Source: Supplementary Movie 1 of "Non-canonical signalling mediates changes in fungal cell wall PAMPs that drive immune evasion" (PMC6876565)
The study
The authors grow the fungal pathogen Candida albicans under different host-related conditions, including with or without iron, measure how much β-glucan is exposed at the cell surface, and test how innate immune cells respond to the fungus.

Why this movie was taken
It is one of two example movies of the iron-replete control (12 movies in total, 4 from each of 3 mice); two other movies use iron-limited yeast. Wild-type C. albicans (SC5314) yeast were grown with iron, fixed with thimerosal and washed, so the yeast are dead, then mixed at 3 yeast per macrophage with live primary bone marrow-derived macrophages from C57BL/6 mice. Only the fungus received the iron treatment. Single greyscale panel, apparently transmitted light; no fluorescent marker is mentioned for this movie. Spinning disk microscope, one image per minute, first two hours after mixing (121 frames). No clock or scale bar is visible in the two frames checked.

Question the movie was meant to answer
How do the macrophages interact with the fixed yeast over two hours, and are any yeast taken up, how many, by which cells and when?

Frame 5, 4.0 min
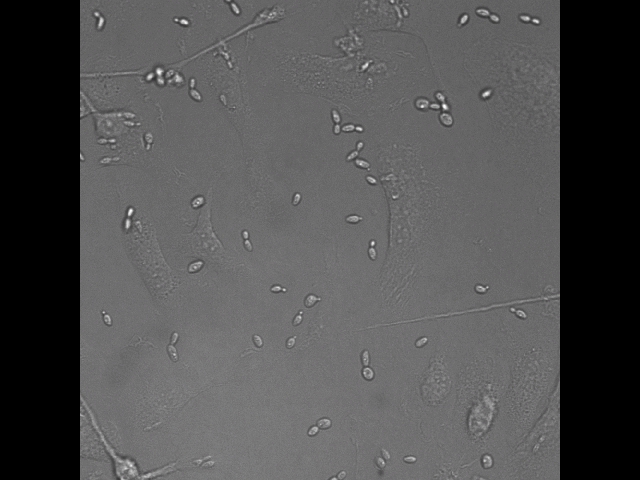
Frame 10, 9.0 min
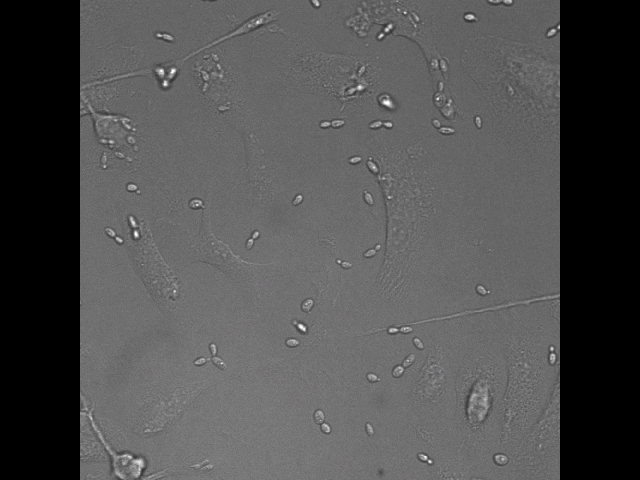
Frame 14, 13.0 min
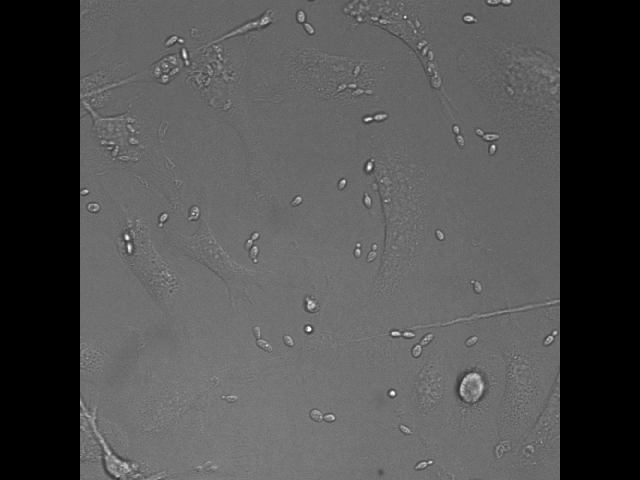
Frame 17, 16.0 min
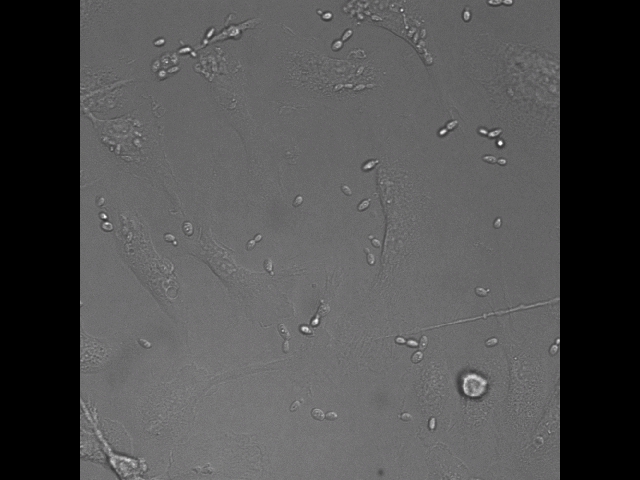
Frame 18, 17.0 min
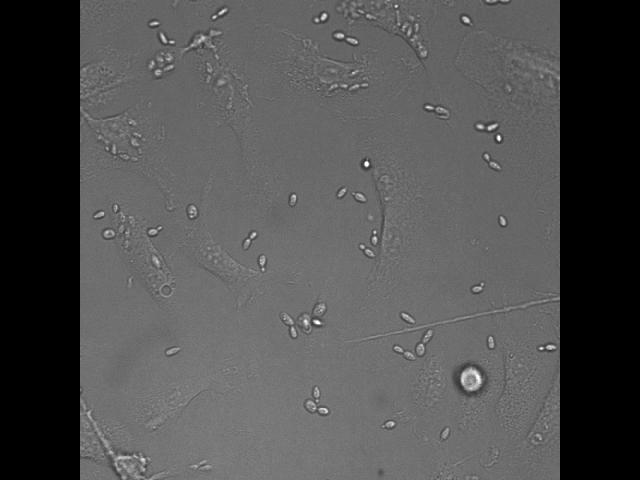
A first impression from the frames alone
Yeast outlines fade in some macrophages but persist in others. Seen: the first feeder shows about five yeast early and the central macrophage shows several at about 17 to 24 min. In late frames (about 75 to 120 min) both are flat and granular, with few or no distinct yeast outlines. In the same frames the elongated and lower-left macrophages still show sharp yeast, so general defocus is not a complete explanation. Inference: yeast may be degraded, lose contrast in maturing phagosomes, lie at another depth, or have been released. Because the prey are dead, different fates would reflect the macrophage or phagosome rather than fungal escape. The notes treat cargo as retained and do not compare its visibility between cells.

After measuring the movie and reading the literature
Some swallowed dead yeast fade to shells
Some dead Candida yeast that appear to be inside mouse macrophages lose their solid look over about 20 to 70 minutes, leaving faint outlines or small granules, while yeast outside the cells stay visible for the whole two hours; the cause was not tested.

The cause of this fading is untested: the movies carry no lysosome marker, inhibitor or z-stack. What can be shown is that some dead Candida that appear to be inside macrophages lose their solid look while yeast outside do not.

The worry is focus, which wanders. A free yeast flips from bright-centred to dark-centred many times and serves as a gauge. At matched bright focus the central macrophage holds five or six yeast-sized blobs in 4 of 4 frames at 18-21 and none in 19 of 19 frames from 62 to 120; the free yeast scores one blob in all of them. That zero alone is not enough, because the elongated cell also reads zero at bright focus while dark bodies remain. Counting both polarities over all frames, however, the central cell's median is zero from frame 52 on. Its bodies shrink in place by eye. The first feeder looks similar but was judged by eye and rounds up meanwhile.

The supposedly persistent cells are mixed. In the elongated macrophage the five largest dark bodies go from 44, 38, 36, 35, 31 px at frame 51 to 39, 25, 21, 19, 16 px at frame 107, with the free yeast at 55-56 px; but the largest hardly changes, and objects of 53-73 px appear at 111-119. In the lower-left cell early cargo shrinks and the sharp pair came late. Time since uptake probably explains part of the difference between cells, but it was not scored.

Other movies suggest what fading means. In Movie 2, two yeast fall from 43 and 42 px of dark interior to 12 and 11 px, each leaving an outline and a dense granule; the decline is uneven because of focus, and the field control slips slightly. Late arrivals in that cell stay solid. In Movie 4, one iron-limited yeast pales in about 20 minutes beside darker neighbours. Movie 3 shows pale ovals only, not followed from intact yeast. All three singly measured yeast faded, but they were picked because they did.

Digestion in the phagolysosome is the simplest reading; leakage without enzymes is the main rival. The nearest paper opened shows killed C. glabrata in degradative phagosomes and a few live yeast degraded on video; killed C. albicans phagosomes are also known to mature fast. What is left as new is the sequence from solid yeast to outline plus granule. The source paper, including Fig. 5, reports uptake only. This is an ordinary, mostly expected phenomenon: a new case of a known kind. Wall-labelled fixed yeast with and without bafilomycin or cathepsin inhibitors would decide it.

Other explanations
Leakage, swelling or acid/oxidant change of fixed yeast in the phagosome without enzymatic digestion: not excluded, about 0.2.
Optical index matching by cytoplasm or phagosome fluid: predicts loss at engulfment, whereas bodies shrink over tens of minutes; about 0.1 as the full cause.
Defocus or change of depth: does not explain the central cell at both polarities or retained outlines in Movie 2, but clearly modulates single frames; about 0.08 as the full cause, higher for the first feeder, which rounds then spreads.
Release: no exit seen at one-minute steps in the sheets examined, not tracked exhaustively; about 0.04.
Never inside: no z-stack; about 0.03.
A difference in macrophage type or state, as the first reader's cell comparison suggests (a modifier, so counted separately): about 0.3 as a contributor. Partial loss in the elongated and lower-left cells argues against an all-or-none split, but longer survival of some yeast there is for it.

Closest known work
Nearest: PMC4006850 (opened). Heat-killed C. glabrata lie in acidified, more degradative phagosomes, and a small subset of live yeast delivered to acidic phagosomes was degraded in Video S1 (video not viewed). Same: degradation of phagocytosed yeast in live imaging. Left as new: the label-free sequence of solid body to outline plus granule, in thimerosal-fixed C. albicans in primary BMDM, in a few selected yeast.
PMC4324242 (opened): killed C. albicans phagosomes mature faster than live ones (LysoTracker, Magic Red cathepsin); markers, not loss of the yeast body, in passages read.
PMC9589029 (opened): C. albicans phagosomes acidify about 2 min after engulfment; no cargo loss in passages read.
PMC3305454 (opened): UV-killed C. albicans engulfed in about 4 min; no digestion passage found.
PMC9163141 (opened): fixed S. cerevisiae in BMDM; phagolysosomes release soluble products while retaining the particle.
PMC12377716 (opened): syntaxin-2 and bacterial degradation; related only in kind.

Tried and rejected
General defocus as the sole cause: tested with one free yeast as gauge and both polarities; rejected for the central cell, not tested for the first feeder. Bright-focus blob count as a stand-alone test: rejected, because it also reads zero in the elongated cell when dark bodies are visible. Duplicate frames: none. Drift: whole-frame estimates up to about 11 px per 20 frames; ROIs hand-followed. Elongated-cell decay rate: abandoned, since a fixed ROI catches 53-73 px objects late. Rate by iron condition and unbiased survey of all ingested yeast: not done; no scored uptake times. Ten literature searches found no label-free time course like this, which is weak evidence of absence.

